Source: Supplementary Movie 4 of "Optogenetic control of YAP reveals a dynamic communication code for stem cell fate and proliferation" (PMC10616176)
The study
The authors use light to move the transcriptional regulator YAP out of the nucleus and ask how YAP level and timing affect target genes, cell fate and proliferation.

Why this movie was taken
To follow transcription of one target gene, Oct4, in a living cell before and during illumination. YAP-knockout E14 cells carry LEXY-YAP (exported from the nucleus under blue light) and 24 MS2 repeats in one Oct4 allele; they were imaged 1-1.5 days into spontaneous differentiation. Left: maximum projection of 71 planes (250 nm apart) of the Halo-tagged MS2 coat protein, which fills the nucleus and gathers as a spot on nascent Oct4 RNA. Colours show intensity (bar, low to high), not different markers. Per the legend, a white arrow marks the transcription site and a blue rectangle the illumination phase. Right: MS2 spot intensity over time (zero when no spot is detected); the vertical blue line is illumination start, about 45 min. Frames every 1.5 min, 0 to 298.5 min. The legend gives a 10 µm scale bar, not evident in the frames checked.

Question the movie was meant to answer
Does Oct4 transcription in this cell change when YAP is exported by light, and if so, with what time course?

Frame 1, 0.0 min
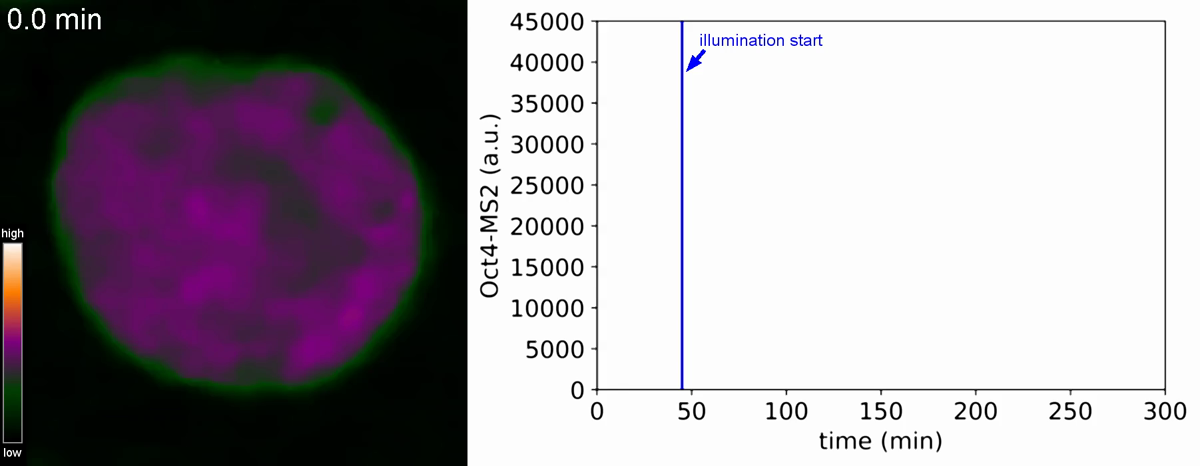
This is the nucleus of one mouse embryonic stem cell, a day or so into leaving pluripotency, when Oct4, a core pluripotency gene, is still open to regulation. One Oct4 allele carries MS2 repeats. Each RNA made from it folds into hairpins that bind the Halo-tagged coat protein, so polymerases working on the gene together would build a bright spot whose intensity reports how much nascent RNA sits there. The other allele is unseen.

YAP does not bind DNA itself; it works mainly through TEAD factors. The only YAP here is LEXY-YAP: blue light unfolds its LOV domain and exposes an export signal, and in other LEXY systems the protein then leaves the nucleus within minutes. The test is whether Oct4 output changes after that, and how quickly. YAP is not imaged, so before light its presence in the nucleus is inferred.

At present the tagged allele shows no detectable transcription. Coat protein fills the nucleus with only broad, soft unevenness, its dimmer patches probably nucleoli or dense chromatin, and no compact spot stands out. The allele could be between bursts, persistently repressed, or making too few transcripts to rise above free coat protein. One time point cannot separate these, and the trace is still empty.

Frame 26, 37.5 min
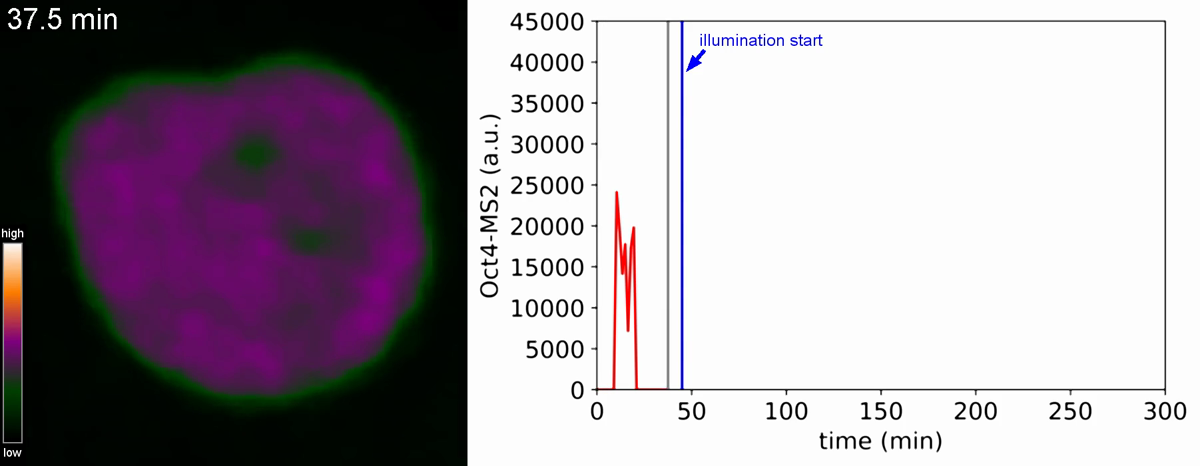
The tagged Oct4 allele is not persistently repressed: it fired one short burst and has fallen quiet again, all before blue light, so YAP export cannot be the cause. A compact transcription site appeared near the nuclear edge. The trace jumps to about 24,000 at 10.5 min, fluctuates, recovers to nearly 20,000 at 19.5 min, and returns to zero by about 21 min. Probably the promoter opened briefly and several polymerases started close together; as initiation lapsed, finished RNAs left the gene. The trace dips to about 7,000 at 16.5 min, but the site is still bright then, so the dip is probably measurement noise rather than a gap between polymerases.

Zero here means undetected rather than silent. A fainter brightening lies at about the same place from 3 to 9 min, before the call, and from 22.5 to 25.5 min, after it, and again near 30 min. This suggests that a few nascent transcripts preceded and outlasted the burst, though uneven free coat protein could look similar. By 37.5 min no spot stands out. This on-off behaviour is the baseline: with YAP presumably still in the nucleus, this allele is mostly off, with one burst detected for roughly 10 min.

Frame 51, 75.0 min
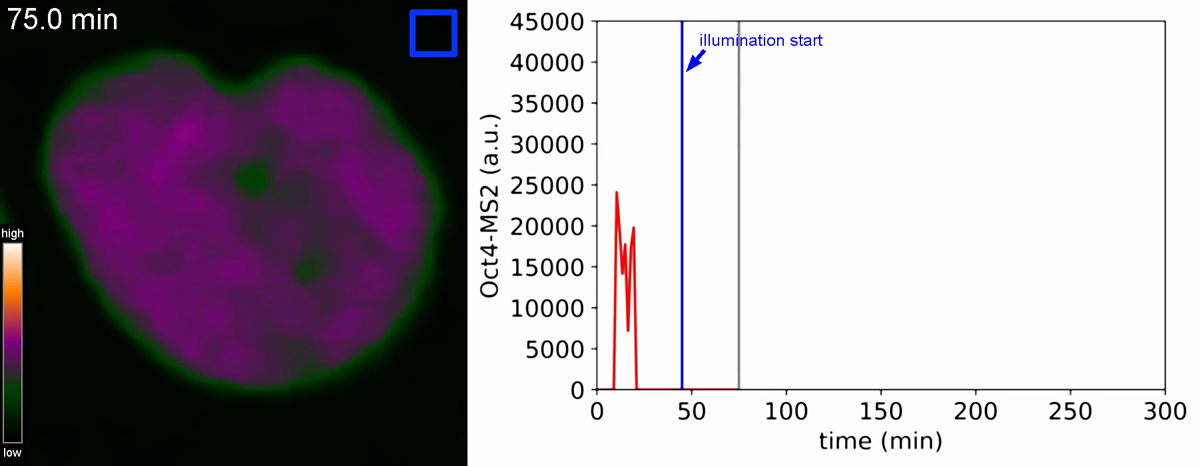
The tagged Oct4 allele has not visibly responded to the first 30 minutes of blue light: its trace stays at zero, as it had since about 21 min. LEXY-YAP has probably left the nucleus by now. It is not imaged here, but in the companion movie of LEXY-YAP stem cells the nuclear signal falls from about 0.85 to 0.3 of the cytoplasmic level within some 5 minutes of light. If so here, losing YAP does not switch this allele on at once. The silence cannot be read as repression either, because it began some 24 minutes before light. A slow response, through TEAD-bound regulators or chromatin, and a chance wait between rare bursts both remain possible.

The silence may not be complete. Faint brightenings recur near the nuclear edge, at 46.5 to 48 min and again from 51 to 60 min, too weak to call and no stronger than uneven free coat protein can be. Another appears on the other side of the nucleus at 75 min. The two dim bodies, probably nucleoli, keep their arrangement, so the nucleus has not simply rotated; the edge signal and the 75 min one are unlikely to be the same locus, and at least one is probably free coat protein.

The nucleus also indents more deeply, probably from cytoskeletal or neighbour forces; a shallow dent preceded light.

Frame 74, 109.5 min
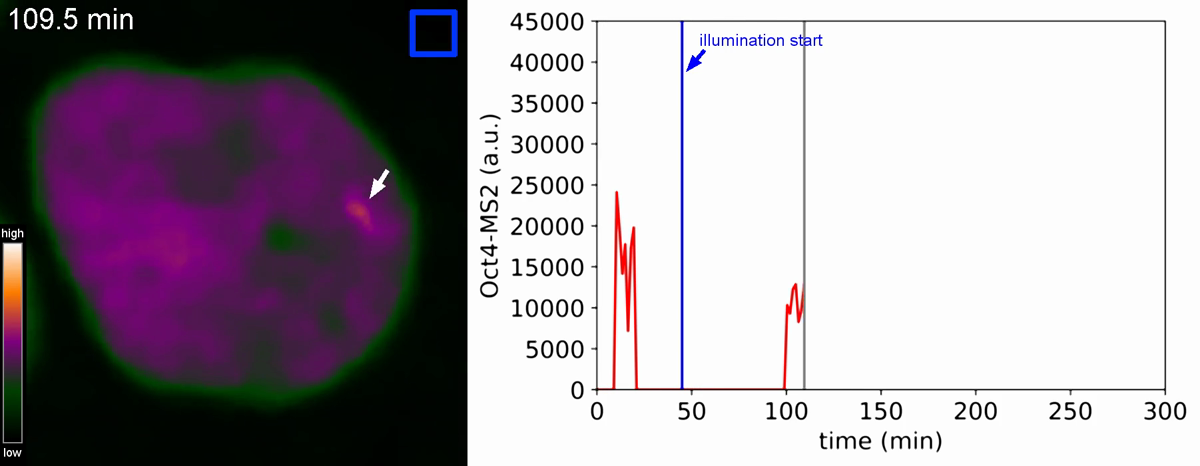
The tagged Oct4 allele is transcribing again, about 55 minutes after blue light began. A compact site forms near the nuclear edge, and the trace rises from zero at 100.5 min, then fluctuates between roughly 8,000 and 13,000, still on at 109.5 min. A weak brightening at about the same place is drawn out from 85.5 min, becomes compact by about 91.5 to 97.5 min, and is lost at 99 min just before detection. A few polymerases had therefore probably started about 10 minutes earlier, 45 minutes or so into light. The opposite side of the nucleus also brightens from 79.5 min, but spreads into a mesh too broad for one locus, so it is probably free coat protein.

The delay would suit an indirect effect of YAP loss, such as slow release of repression at the promoter. But this burst is only about half as strong as the pre-light peak and has not yet clearly outlasted it, so chance firing fits equally well.

The site now looks elongated, perhaps from locus movement or separated sister copies. The nuclear indentation has relaxed, with no evident link to transcription.

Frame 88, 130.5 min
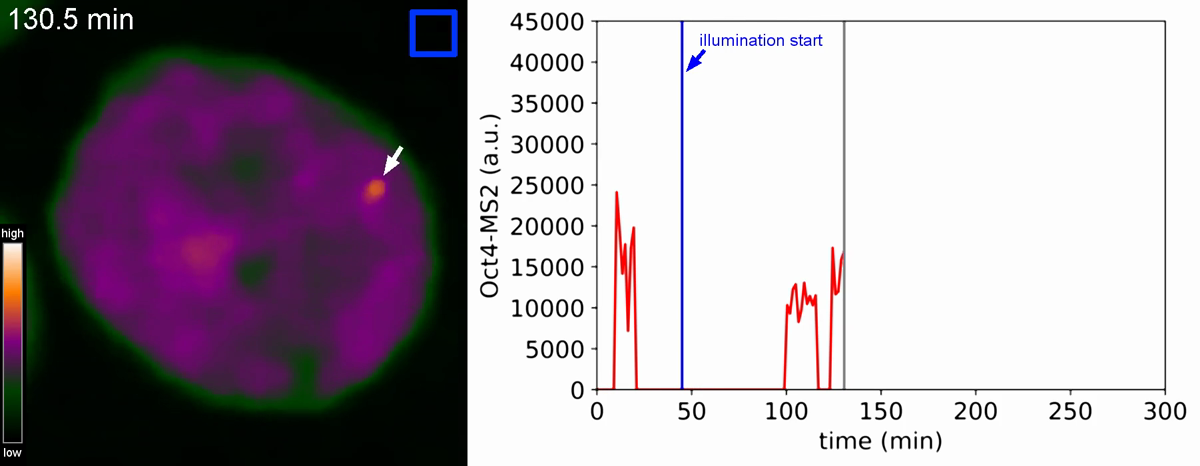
The tagged Oct4 allele now stays active far longer than before light, with transcription persisting or restarting almost at once through about 30 minutes, against roughly 10 in the first burst. The trace holds near 10,000 to 13,000, reads zero from about 117 to 123 min, then rebounds to about 17,000, dips and recovers. That gap is probably not true silence: a weak compact site remains at the same place at 120 min, and a clear one is present at 123 min while the trace still reads zero. Initiation probably slackened and then new polymerases loaded, keeping some nascent RNA on the gene; missed detection may exaggerate the gap.

Longer activity more than an hour into light favours a delayed effect of YAP loss over a chance burst, but one allele with one earlier burst cannot settle it. Output still has not exceeded the pre-light peak.

The elongated site is compact again from 112.5 min, so lasting separation of sister copies is unlikely.

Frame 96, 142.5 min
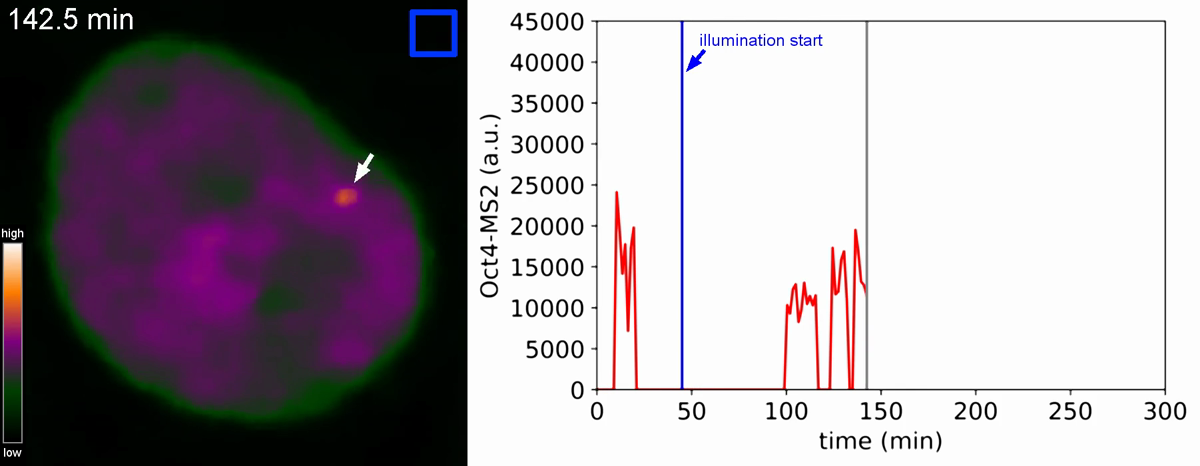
The tagged Oct4 allele stays in its active phase and fires in pulses, pausing only briefly before reloading. The site is strong at 132 min and nearly lost at 133.5 min. By 135 min a faint compact spot lies at the same place, still read as zero, then the site is detected at 136.5 min with a peak near 19,500 and is plainly bright by 138 min. The trace falls to about 11,000 by 142.5 min. Mouse Oct4 is only about 5 kb, so each RNA probably stays on the gene for just a few minutes. A short lapse in initiation would therefore drain the site quickly, and a new convoy of polymerases would refill it.

The successive peaks since light, about 13,000, 17,000 and 19,500, hint that more polymerases load per pulse. This fits a slowly building effect of YAP loss, though the pre-light peak, about 24,000, is still higher.

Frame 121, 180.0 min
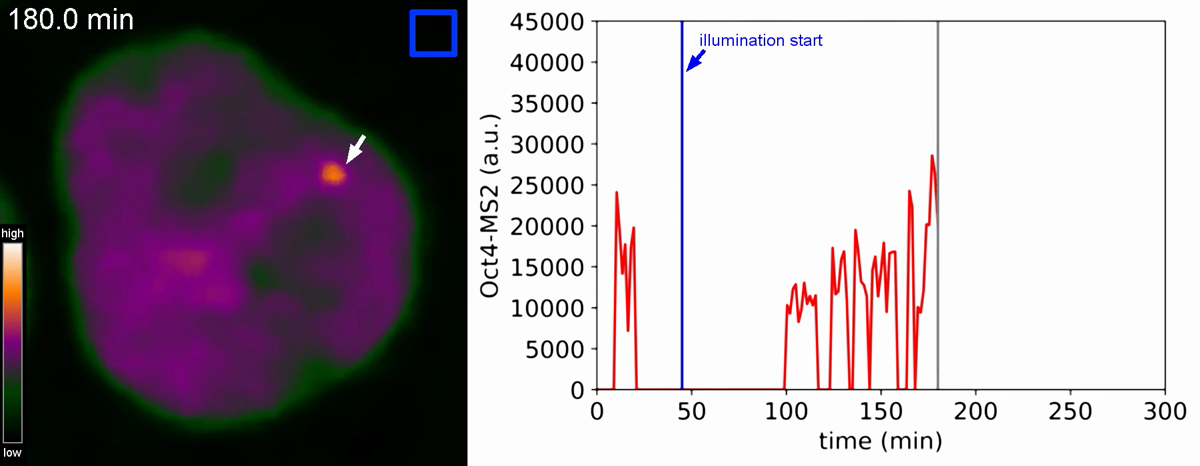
The tagged Oct4 allele is now more active than at any time before light, with pulses that follow closely and grow stronger. Since about 100 min its site has been detected roughly four-fifths of the time, against about a quarter of the pre-light period. The trace reaches about 18,000 near 151 min and 24,000 at 165 min, then climbs from near 10,000 to about 28,500 at 177 min, the first peak above the pre-light maximum. More polymerases probably load per pulse, though slower elongation or RNA release would also brighten the site.

Some pauses are overstated: at 162 min a compact site is plain although the trace reads zero.

A build-up over two hours suits gradual relief of repression after YAP export better than an immediate switch. But replication of the locus could also raise output, with unresolved sister copies firing together, and this cell has no unlit control.

A second, diffuse brightening deeper in the nucleus is probably free coat protein, since only one allele is tagged.

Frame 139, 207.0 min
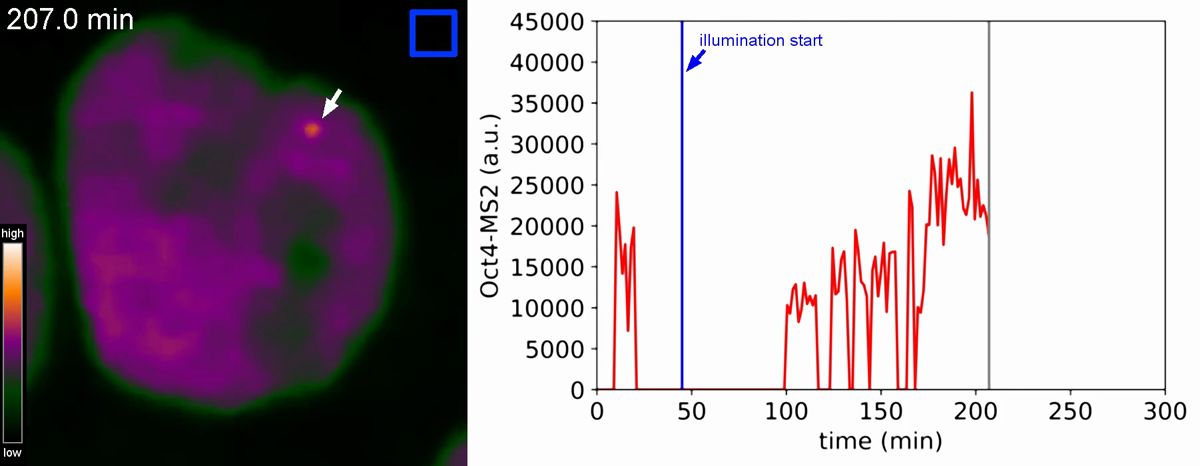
The tagged Oct4 allele has shifted from separated pulses to continuous transcription. Its trace has not touched zero since about 168 min, mostly staying between 18,000 and 30,000, and a site near the nuclear edge persists throughout. New polymerases are probably loading before earlier RNAs leave, so pulses overlap and the gaps fill in.

Output is no longer clearly climbing. The 36,000 peak at 198 min lasts a single time point, and the site then looks broader and dimmer than at 189 min, so it is weak evidence for a real surge. By 207 min the site is small and the trace has eased to about 19,000, which may be normal fluctuation.

Sustained firing more than two hours into light strengthens the case for delayed relief of repression after YAP export. Replication remains a rival: two sister copies firing independently would roughly double the signal and also fill gaps. The site looks elongated at 202.5 min but single again at 207, so separate copies are not shown.

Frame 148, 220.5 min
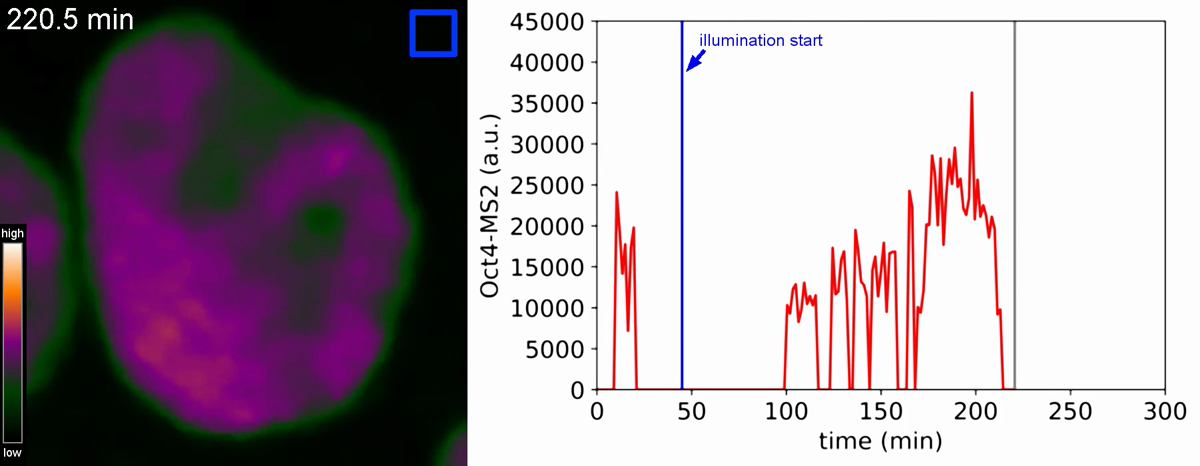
The tagged Oct4 allele has dropped out of its continuous firing, after about 45 minutes, although the blue light is still on. The site is strong at 210 min, then weakens as the trace falls from about 19,000 to 9,000 and reaches zero by 214.5 min. A faint compact site from 214.5 to 217.5 min, undetected by the trace, probably holds the last few nascent RNAs; by 220.5 min only a soft brightening remains. Draining within minutes suggests that initiation stopped and the polymerases already on the gene finished and left.

YAP returning to the nucleus is an unlikely cause, since in the companion movie of LEXY-YAP cells the nuclei stay depleted through nearly two hours of continuous light. YAP loss, whatever it contributed to the firing, therefore does not seem to lock the allele on. The quiet spell so far only matches the longest earlier pause under light, so this may be a pause or a lasting shutdown. Free coat protein still fills the nucleus, so bleaching is unlikely. Two independently firing sister copies would less readily stop together, which slightly weakens that explanation.

The nuclear indentation deepens again near the site, but nothing shows that it silences the gene.

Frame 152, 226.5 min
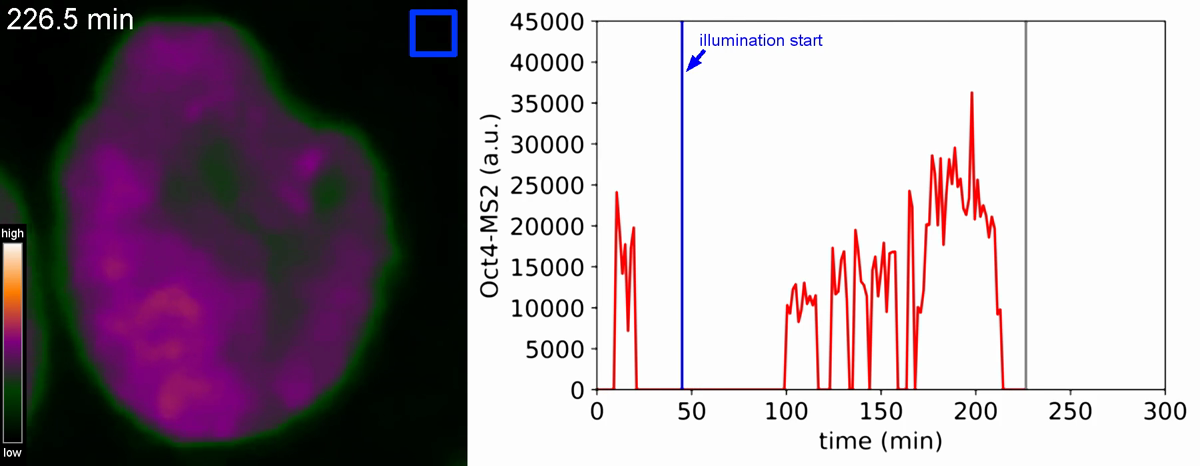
The tagged Oct4 allele stays quiet, so its lapse is more than the brief reloading gaps seen earlier under light. The trace has read zero for about 12 minutes, roughly twice the longest previous pause since activity resumed. The promoter has probably entered a longer inactive state, although this is still far shorter than the silence before 100 min, and renewed firing would not be surprising. If YAP remains exported, any effect of its loss on this allele is either intermittent or fading.

The silence may not be complete. A weak brightening persists near the nuclear edge, beside the smaller dim body, and could hold a few nascent RNAs or just free coat protein. The brighter patches across the nucleus rearrange between time points, as expected for uneven free coat protein.

The indentation stays about as deep while the allele remains off, so it neither supports nor excludes mechanical silencing. The nucleus still retains its coat protein, so envelope breakdown at mitosis does not explain the shutdown.

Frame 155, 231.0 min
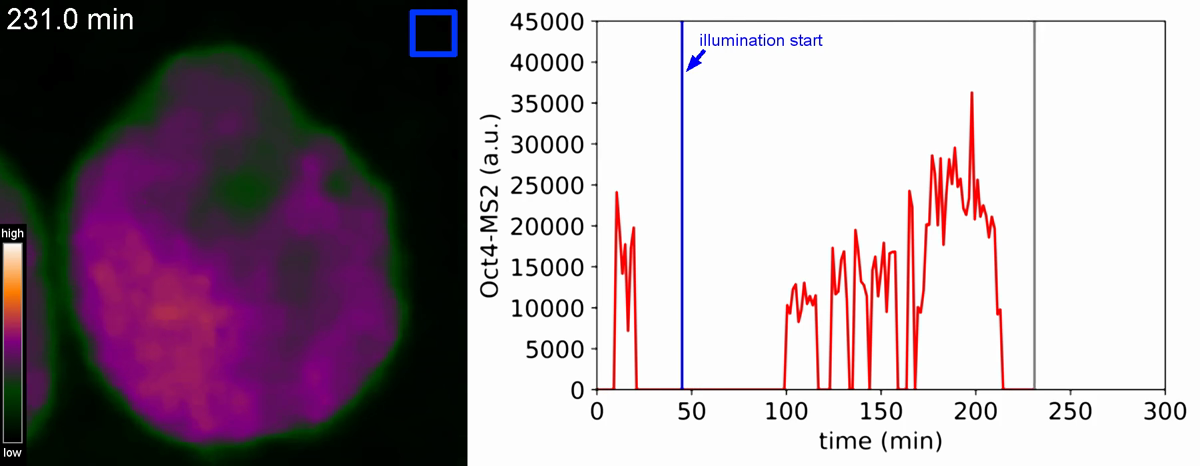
The tagged Oct4 allele remains off, and the silence now looks more complete. The trace has stayed at zero for about 16 minutes. The weak brightening beside the smaller dim body, which might have held a few nascent RNAs, spreads by 228 min into a soft patch and does not sharpen again by 231 min. It was therefore more likely free coat protein, or at most a few RNAs that have since left. Since each RNA probably stays on the gene for only minutes, continued silence means the promoter is not reloading, rather than that a drained gene is waiting to refill. Continued light has not restarted it.

The reporter itself is not running out: coat protein brightens broadly on the side of the nucleus away from the site. That spread is too diffuse for transcription at one locus and probably reflects the nucleus tilting or thickening there as its outline changes, with more out-of-focus light adding to the projection. The larger dim body, probably a nucleolus, also looks rounder and clearer, which fits the same reorientation.

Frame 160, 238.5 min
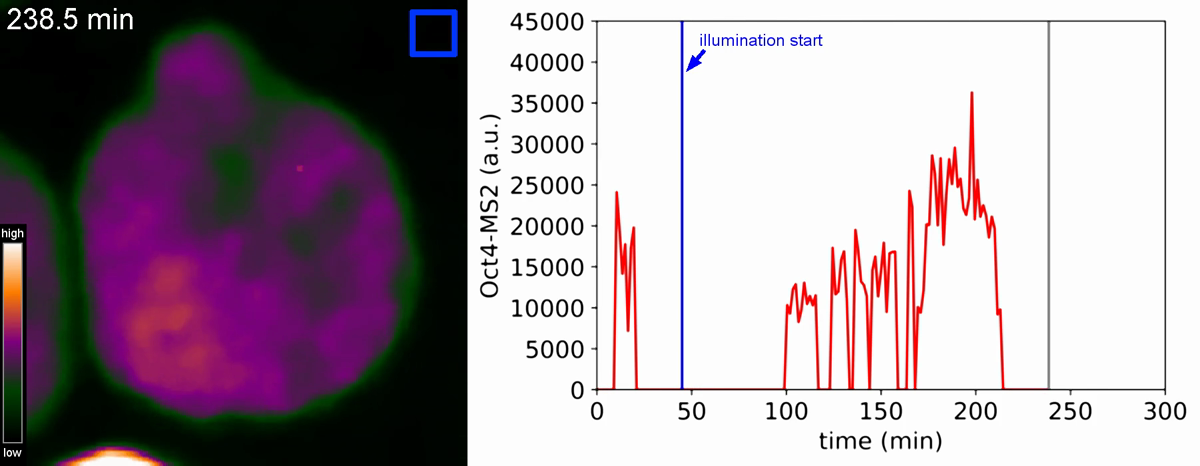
The tagged Oct4 allele remains off, about 24 minutes after its continuous firing ended and with the light still on. No lasting compact site forms and the trace stays at zero, so the promoter is still not reloading. A pinpoint at 238.5 min is far smaller than earlier transcription sites and appears only once, so it is probably detector noise. YAP export, if it persists, is therefore not enough to keep this allele firing. This silence is still much shorter than the roughly 80 minutes before 100 min, so a long pause and a lasting shutdown both remain possible.

The nucleus meanwhile reshapes: its broad bulge narrows into a necked lobe over several minutes, probably squeezed by the cytoskeleton or neighbouring cells. The shutdown came before this constriction, so the constriction cannot have caused it. The free coat protein opposite the lobe concentrates into a smaller patch, too broad to be transcription at one locus. Because the projection keeps only the brightest plane at each point, extra thickness alone would add little; the nucleus may be tilting toward the lens or folding there. A neighbour entering the field is far brighter, probably because it holds more coat protein.

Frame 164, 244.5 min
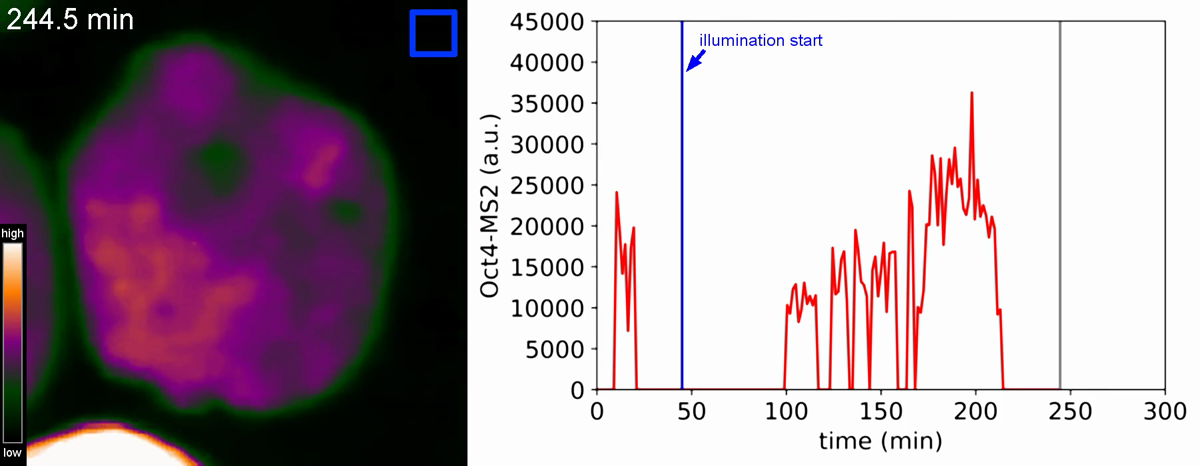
The tagged Oct4 allele still has no detected transcription, about 30 minutes after its continuous firing ended, but it may be starting again. A small brightening appears at 243 min near the nuclear edge, beside the smaller dim body where the weak signal lay after shutdown. By 244.5 min it is larger and elongated. A few polymerases may be loading, with the trace at zero because the signal is below detection. The signal is no brighter than free coat protein elsewhere, so only sharpening into a lasting compact site would show a restart.

Free coat protein brightens across much of the opposite side, forming a mesh around dim pockets, too broad for one locus. The nucleus narrows, its lobe broadens back into the main body, and its edge dents facing the very bright neighbour, which moves closer. The neighbour may deform or tilt the nucleus there, but it cannot be the sole cause, because that side had been brightening since before the neighbour appeared. The change need not mean more coat protein.

